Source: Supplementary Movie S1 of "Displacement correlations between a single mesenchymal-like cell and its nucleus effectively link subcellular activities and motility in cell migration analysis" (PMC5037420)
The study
The authors film single cultured cells together with their nuclei and compare, from one minute to the next, how the centre of the cell and the centre of the nucleus are displaced. They ask whether this comparison can be used to classify what a crawling cell is doing and to measure its motility.

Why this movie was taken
It is one of four example movies, each of a single NIH 3T3 mouse fibroblast, chosen from 50 to illustrate different kinds of migration behaviour. The cell expresses red fluorescent protein and its nucleus is stained live with Hoechst 33342; in the file the cell body appears magenta and the nucleus green (colour assignment inferred from the frames). No drug treatment is described. Cells were plated on fibronectin-coated glass and imaged with a 20x objective, once per minute for one hour. Single panel; no clock or scale bar is visible in the frames supplied. The file has more frames than the 61 time points expected, so time points are probably repeated or blended.

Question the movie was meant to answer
How do the outline and position of the cell change over the hour, and how does the nucleus move relative to the cell?

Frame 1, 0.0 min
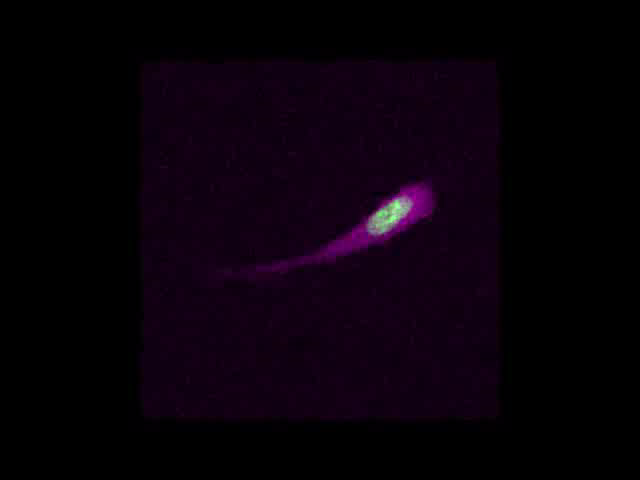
This fibroblast is already strongly polarised, with its nucleus and most of its cytoplasm gathered near a short, blunt end and a long process tapering away behind. In crawling fibroblasts generally, actin polymerisation pushes the front outward, integrins grip the fibronectin, and myosin II contraction pulls the cell body forward and helps detach the rear. Actin cables and microtubule motors linked to the nuclear envelope through LINC complexes move and position the nucleus. These steps need not coincide: extending a front or retracting a tail shifts the cell's centre even if the nucleus stays put, and the minute-by-minute comparison of the two centres probes that coupling.

The red fluorescent protein probably fills the cytoplasm, so its fading along the process reports a thinning volume, and the faint tip may reach farther than it appears. The Hoechst-stained nucleus is oval and aligned with the cell's long axis, as expected if a narrow, tensed cell body shapes it; its bright spots are probably the AT-rich chromocentres typical of mouse cells. Because the process carries cell area far behind, the cell's centre should lie tailward of the nucleus. The shape suggests a migrating cell with an unretracted tail, blunt end leading, but one frame cannot show direction, and the process could instead be a protrusion.

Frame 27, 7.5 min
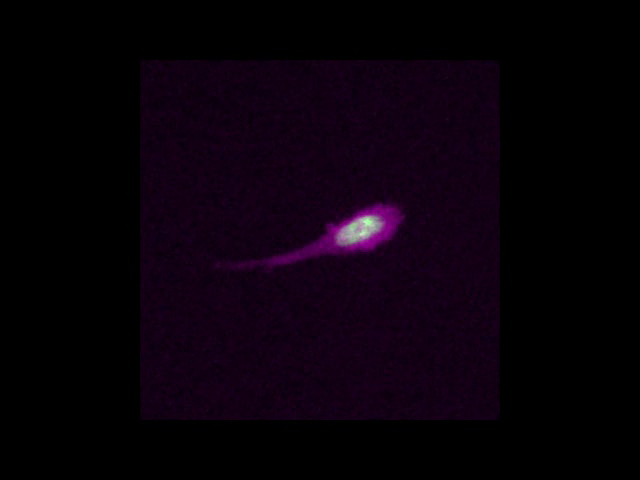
The fibroblast is drawing its body toward the long process: the blunt end retracts and the nucleus travels with it by roughly two-thirds of a nuclear length, while the process's visible tip stays almost in place. The stationary tip argues against whole-field drift and suggests that adhesions there hold while those under the blunt end yield. This weakens my earlier reading of the blunt end as the front; it now behaves as a rear, although the process has not clearly advanced.

Most of the shift comes in the first two to three minutes, then slows to a creep. That would fit myosin-driven contraction and elastic recoil after adhesions released, but neither is labelled. Nucleus and blunt end keep nearly the same spacing, so they appear mechanically coupled, and the nucleus turns into line with the process. The body broadens as the cell shortens, and small projections change around its margin, possibly blebs, short protrusions or retraction remnants.

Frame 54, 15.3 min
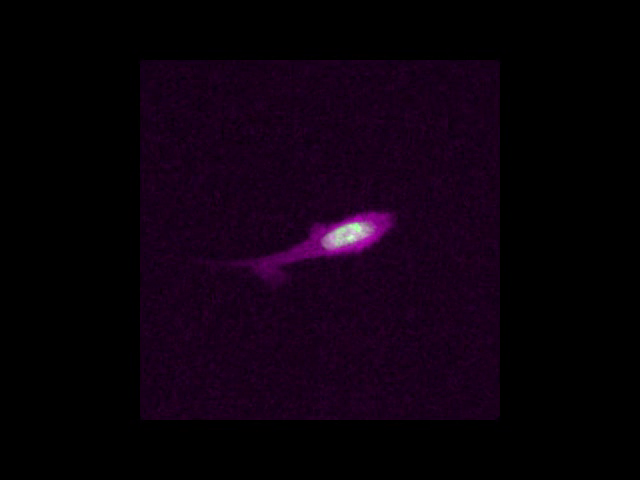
The fibroblast is building a new protrusion on its process, strengthening the view that this end is becoming the front. A small bump partway along the process grows from about 10 min into a dim, fan-shaped flap by 15.3 min. Its faintness suggests a thin sheet, probably a lamellipodium driven by branched actin, though actin is unlabelled. The thin tip also reaches slightly farther, with a faint bead at its end for several minutes, before becoming hard to see.

The nucleus creeps in the same direction, by about a fifth of its length, and the blunt end follows and narrows to a taper. This slow, steady advance contrasts with the earlier lurch and fits continued traction more than recoil. The nucleus looks slightly slimmer, perhaps squeezed as the body narrows. The process thickens between nucleus and flap, suggesting that cytoplasm is moving forward. Bulges beside the nucleus come and go within minutes, as blebs or ruffles would, whereas the flap persists and grows.

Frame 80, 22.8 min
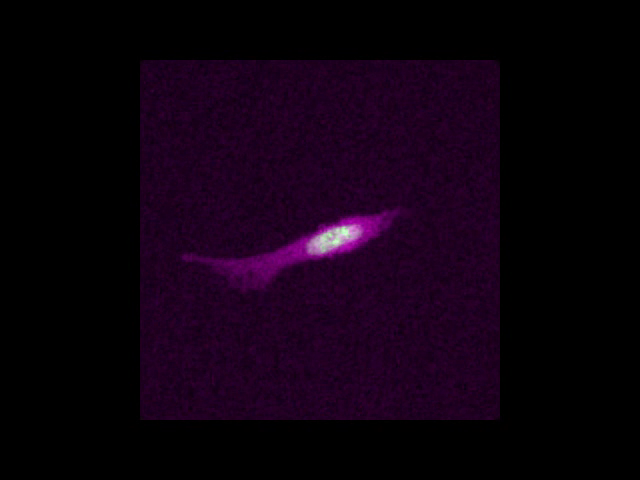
The fibroblast is consolidating its new front while its rear lags, so the cell lengthens. The flap stays mobile: it splits briefly into two lobes, then extends as one. By about 20 min a second small protrusion appears closer to the tip, and by 22.8 min the gap between them has filled into a broad, thin sheet. This would fit local actin-driven protrusions merging into one lamellipodium. The tip also reaches slightly farther and its end becomes clearer, perhaps as cytoplasm enters it.

The nucleus keeps advancing steadily, by about a quarter of its length, without another lurch. The rear no longer follows: its margin draws into a narrow tail, whose faint end lies slightly farther back after about 20 min. Residual adhesions are probably holding it while the body is pulled forward, although a small rearward protrusion is possible. The close coupling I noted between nucleus and rear was therefore temporary. The bulge beside the nucleus disappears within about a minute, so it was not a competing front.

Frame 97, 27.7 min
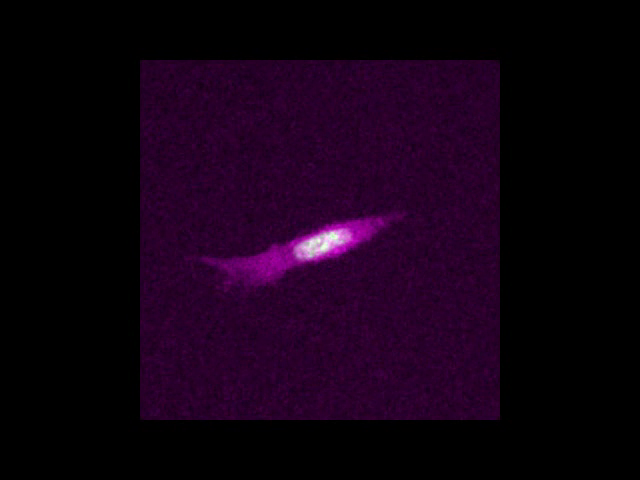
The fibroblast is moving its nucleus and cytoplasm into the new front while the two ends of the cell advance little. The nucleus travels steadily forward by about a fifth of its length, closing on the sheet. The neck between them widens and the cytoplasmic signal there and in the sheet strengthens, suggesting that the front is filling and thickening. Traction from adhesions under the sheet, with actomyosin contraction pulling or squeezing the body forward, would explain this, although neither is labelled.

The sheet's forward margin becomes ragged, with small short-lived projections, and spreads slightly toward the tip, while its outer edge shows no comparable net advance. The narrow tip loses its bead by about 24.5 min and thins or partly withdraws, so the fuller tip I noted earlier did not last; the broad sheet now looks like the main front. The rear still stretches into a thin tail that has not released. Nucleus and cell ends therefore remain only loosely coupled. A small bulge ahead of the nucleus at 27.7 min is too new to interpret.

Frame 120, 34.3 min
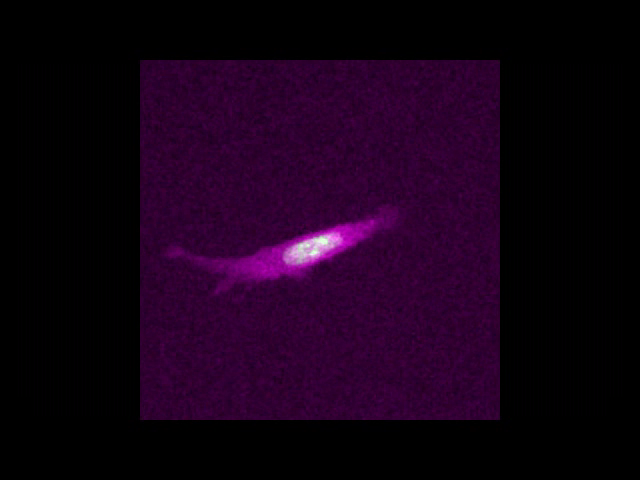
The fibroblast is extending its narrow tip again while its nucleus follows and its rear stays largely in place, so the cell lengthens further. The tip gains about half a nuclear length and ends in a small, faint swelling by 34.3 min, probably a new actin-rich protrusion. This corrects my last note: the broad sheet is no longer the clear main front. Its outer margin has partly withdrawn, leaving a narrow spur that may still be anchored by adhesions, while cytoplasm fills a more streamlined path toward the tip.

The nucleus advances steadily by about a fifth of its length, without a lurch, consistent with continued traction rather than recoil. The rear holds its thin tail until about 33 min, then ends in a short, dim, blunter lobe slightly closer to the nucleus. That could be early tail release or a small local protrusion; the body has not recoiled.

The bulge ahead of the nucleus flattened within minutes, but from about 34 min the cell starts a shallow, dim bulge on one flank beside the nucleus, on the same side as the spur. It could be a bleb, a ruffle or the start of a side protrusion, and appears while the tip is still fully extended.

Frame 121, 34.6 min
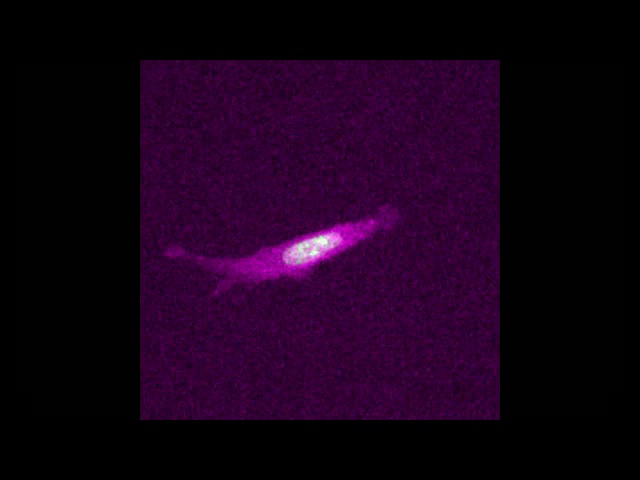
The fibroblast keeps its overall layout over these few seconds, but the new bulge on its flank goes on growing: its edge stands slightly farther out beside the nucleus, by about a fifteenth of a nuclear length, continuing the rise that began just before. This steady outward trend makes it more than flicker, although a bleb, a ruffle and a young side protrusion would all still look like this. The nucleus, the narrow tip with its faint swelling, the side spur and the dim rear lobe stay in place. The spur looks a little thinner and the rear lobe a little crisper, but neither change is large enough to count as retraction or protrusion.

The step is shorter than the one-minute sampling, so these frames may be repeated or blended versions of neighbouring time points, and the small changes say little about speed. The cell shows no sudden recoil like the early lurch, so the tail has probably not let go abruptly. Whether the rear lobe is early release or a small protrusion remains open.

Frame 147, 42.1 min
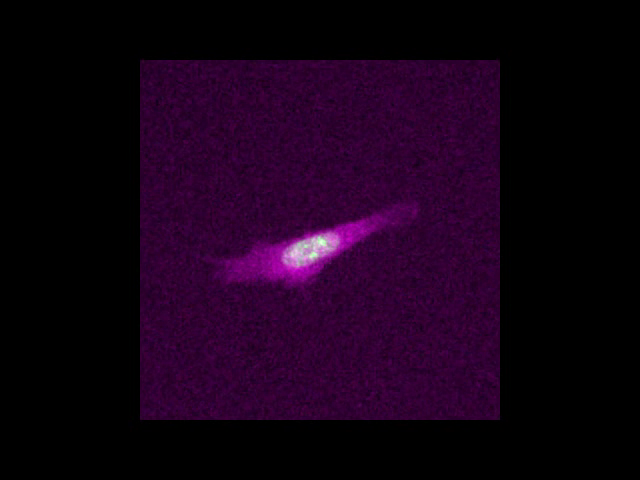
The fibroblast is losing its front and extending its former rear while its nucleus stalls, which may be the start of a polarity reversal. The leading tip loses its swelling, then thins to a faint strand by about 38 min, probably a retraction fibre still held by adhesions, and by 42.1 min the visible end has withdrawn by roughly two-thirds of a nuclear length. The side spur also shrinks into a short, broad, ragged edge.

The dim lobe at the opposite end advances by about a third of a nuclear length, mostly between 36 and 38 min, then holds and fills. It was therefore a protrusion, not the early tail release I considered.

The cell's centre moves backward by about a quarter of a nuclear length, while the nucleus shifts less than a twentieth: the outline is changing around an almost fixed nucleus. The nucleus becomes plumper, about a fifth wider at unchanged length. It may be widening because the narrow body no longer squeezes it from the sides, though its height is unseen. The flank bulge beside it grows and persists. It began before the tip retracted, so cytoplasm displaced from the front cannot explain its start, though such cytoplasm may now be filling it.

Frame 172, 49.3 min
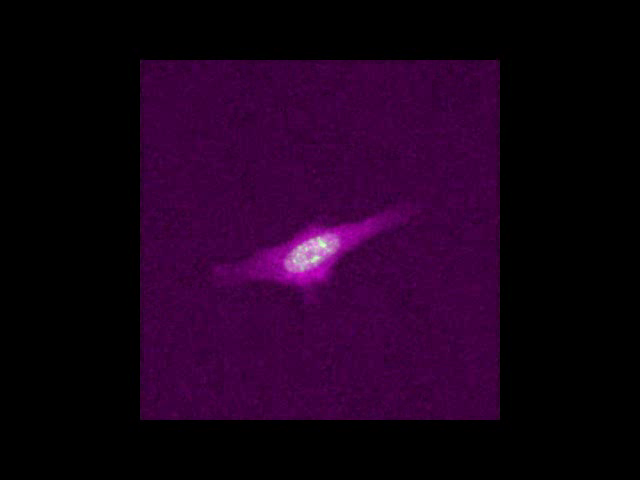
The fibroblast pauses without a dominant front: both ends stay about where they were while cytoplasm collects around the nucleus. My suggested polarity reversal is therefore not supported so far. The former rear's lobe does not advance but narrows to a faint point. At the opposite end, the ragged edge collapses by about 44-45 min into a slender process, which briefly carries a small swelling near 47 min. Anchored tips with retracting sheets between them would explain this, though adhesions are unlabelled.

The nucleus barely travels along the cell, shifting less than a tenth of its length toward the lateral bulge. It gradually tilts a few degrees away from the line joining the two ends and stays plump, as weaker or less balanced tension might allow. The bulge persists and its corner moves toward the former rear, so a side protrusion now seems likelier than passive displacement alone. A smaller bump on the opposite flank appears by 47 min and persists. A faint spike below the bulge is too new, and too noisy, to interpret.

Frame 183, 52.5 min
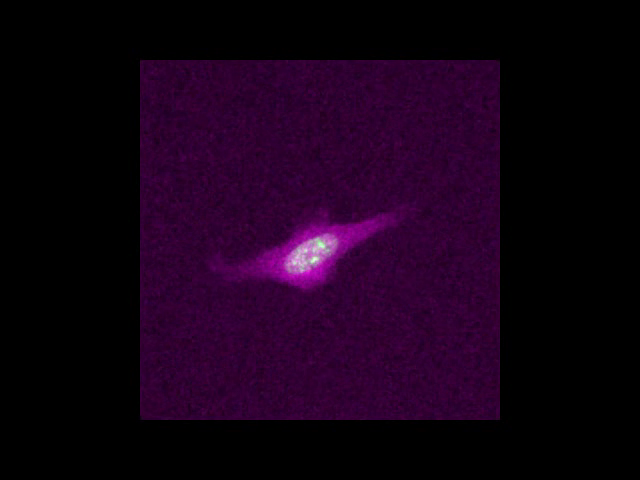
The fibroblast remains stalled and is now putting its protrusive activity into its flanks rather than its ends. The small bump on the flank opposite the lateral bulge sends out a thin, faint projection from about 51 min, which lengthens through 52.5 min. Its dimness suggests little cytoplasmic volume, as in a young actin-driven protrusion.

The spike below the lateral bulge fades by about 51 min while the bulge's peak extends a short way toward it. The spike was therefore probably a real but short-lived extension that retracted or was partly filled by the advancing bulge. The bulge's corner, which had been moving toward the former rear, retreats slightly, so the bulge now points more sideways.

The former front narrows further into a faint, bent tip, probably an anchored point left as the surrounding sheet withdraws. The opposite tip barely moves. The nucleus holds its position and shape but tilts about three degrees more, mostly before 52 min, continuing the slow turn away from the cell's long axis. Opposed pulls from the two flanks could turn it without carrying it along, as could falling tension between the cell's ends; neither flank has yet become a front.

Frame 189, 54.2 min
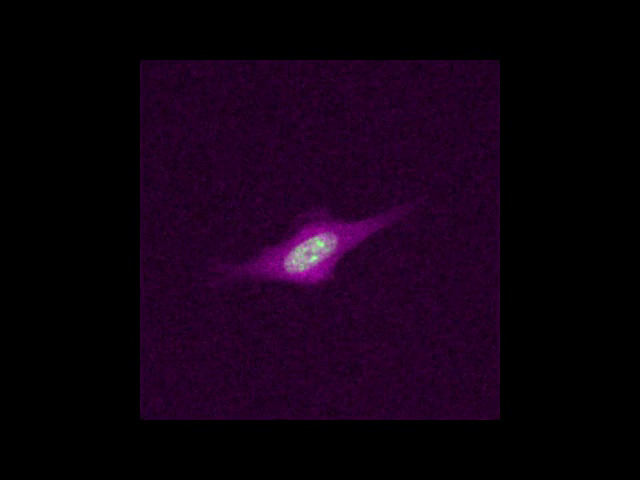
The fibroblast is still reshaping its edges without moving its nucleus, with the changes falling mostly in one step near 53.4 min. The thin projection on the flank opposite the lateral bulge spreads into a low, dim fan that then persists. Its faintness and broadening suggest a thin, probably actin-driven sheet, a small lamellipodium rather than an isolated spike.

The lateral bulge loses its outward peak while its corner shifts back toward the former rear, so its sideways extension was short-lived and its cytoplasm is being redistributed. At the former front, the bent tip disappears, leaving a straighter, fainter process; its last attachment may have yielded, although the whole image dims steadily through this interval and could hide a thin remnant. Despite that dimming, the former rear's tip reaches slightly farther as a fine point. A reversal is therefore again possible, but the nucleus keeps its place and tilt, so these changes have not yet become net traction on it.

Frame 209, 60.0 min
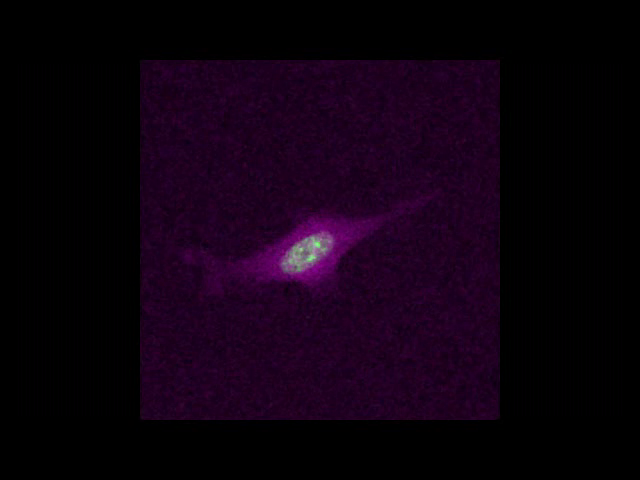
The fibroblast rebuilds protrusions at its original front, so the reversal I raised again is not supported by the end of the hour. By about 56.5 min that fading process carries two dim lobes. The farther one gains about half a nuclear length by roughly 58.5 min, then holds with a brighter end. The nearer one does not last: it fades between about 57.5 and 58.5 min, while a new sideways lobe grows closer to the tip and makes the final fork. Their faintness suggests thin, probably actin-driven sheets, with one failing as another starts farther forward.

The opposite tip also lengthens, mostly around 58-59 min and by about a quarter of a nuclear length, so the cell stretches both ways. The lateral bulge pushes out a short peak again. The fan on the other flank shows an arc-like rim, perhaps a ruffle, that disappears by about 57 min, so it never became a front.

The nucleus creeps only about a twentieth of its length toward the forked end, perhaps the start of renewed traction. Extension again precedes any substantial nuclear movement, showing loose coupling between cell outline and nucleus.

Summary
This fibroblast crawls by protruding, gripping fibronectin and pulling its body along; actin, adhesions and myosin are the probable machinery but are unlabelled. It starts with its nucleus near a blunt end. In the first two to three minutes that end retracts and the nucleus lurches toward the long process. From about 10 to 23 min a flap on the process grows into a broad, thin sheet, marking this side as the front. The nucleus follows steadily until about 34 min, while the rear stretches into a tail and the front shifts from sheet to narrow tip. A side bulge starts beside the nucleus at about 34 min. Between about 35 and 45 min the front collapses, the former rear extends and the nucleus stalls. The cell then broadens around its nucleus and protrudes from its flanks without a dominant front. By 56–60 min it has rebuilt a forked protrusion at the original front, one branch replacing an earlier one, and lengthened the opposite tip, with little nuclear movement.

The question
The movie answers this largely. The cell goes from a tapered, one-sided shape (0 min) to a stretched one with a sheet (22.8 min), then to a spindle (34.6 min), and finally to a broad body with opposed processes (49.3 and 60 min). The nucleus travels about one and a half of its own lengths by 34.6 min, then only about a tenth more. The cell's centre lies about half a nuclear length toward the process at the start and a similar distance ahead at 20 min, when sheet growth has carried it forward faster than the nucleus. It is about a third ahead at 34 min. From 35 to 44 min it moves back by roughly 0.3 nuclear lengths while the nucleus stays almost fixed, so the two centres then nearly coincide. Early on they move together; later outline changes move the centre alone. Faint edges make the outline uncertain, especially at the first and last minutes, and repeated or blended frames leave exact minute-by-minute differences open.

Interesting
First, the former rear regrows to about where the blunt end began (compare 0 and 60 min). The cell may be re-extending along retraction fibres or adhesions it left behind. The return is clear, the cause speculative. Membrane and paxillin labels, or micropatterned fibronectin, could test it.

Second, the nucleus widens by about a third at nearly constant length between 34 and 60 min, mostly during 36–42 min as it stalls, and it turns about ten degrees between 42 and 54 min. Loss of sideways squeezing or of tension might explain this. In mesenchymal stem cells, nuclear and cell areas rise together (PMC4177564), but here the cell gains little area while the nucleus widens most. I am fairly sure of the width change, though height is unseen. Three-dimensional imaging with traction microscopy, blebbistatin and LINC disruption could test it.

Third, the first flank protrusion starts at about 34 min, shortly before the front collapses and the nucleus stalls. A competing side protrusion may therefore have helped end polarity rather than resulting from its loss. The order is fairly clear in one cell; the mechanism is not, and light damage from Hoechst excitation is an alternative. Rac and RhoA biosensors, plus repeats at lower exposure without Hoechst, could separate these.

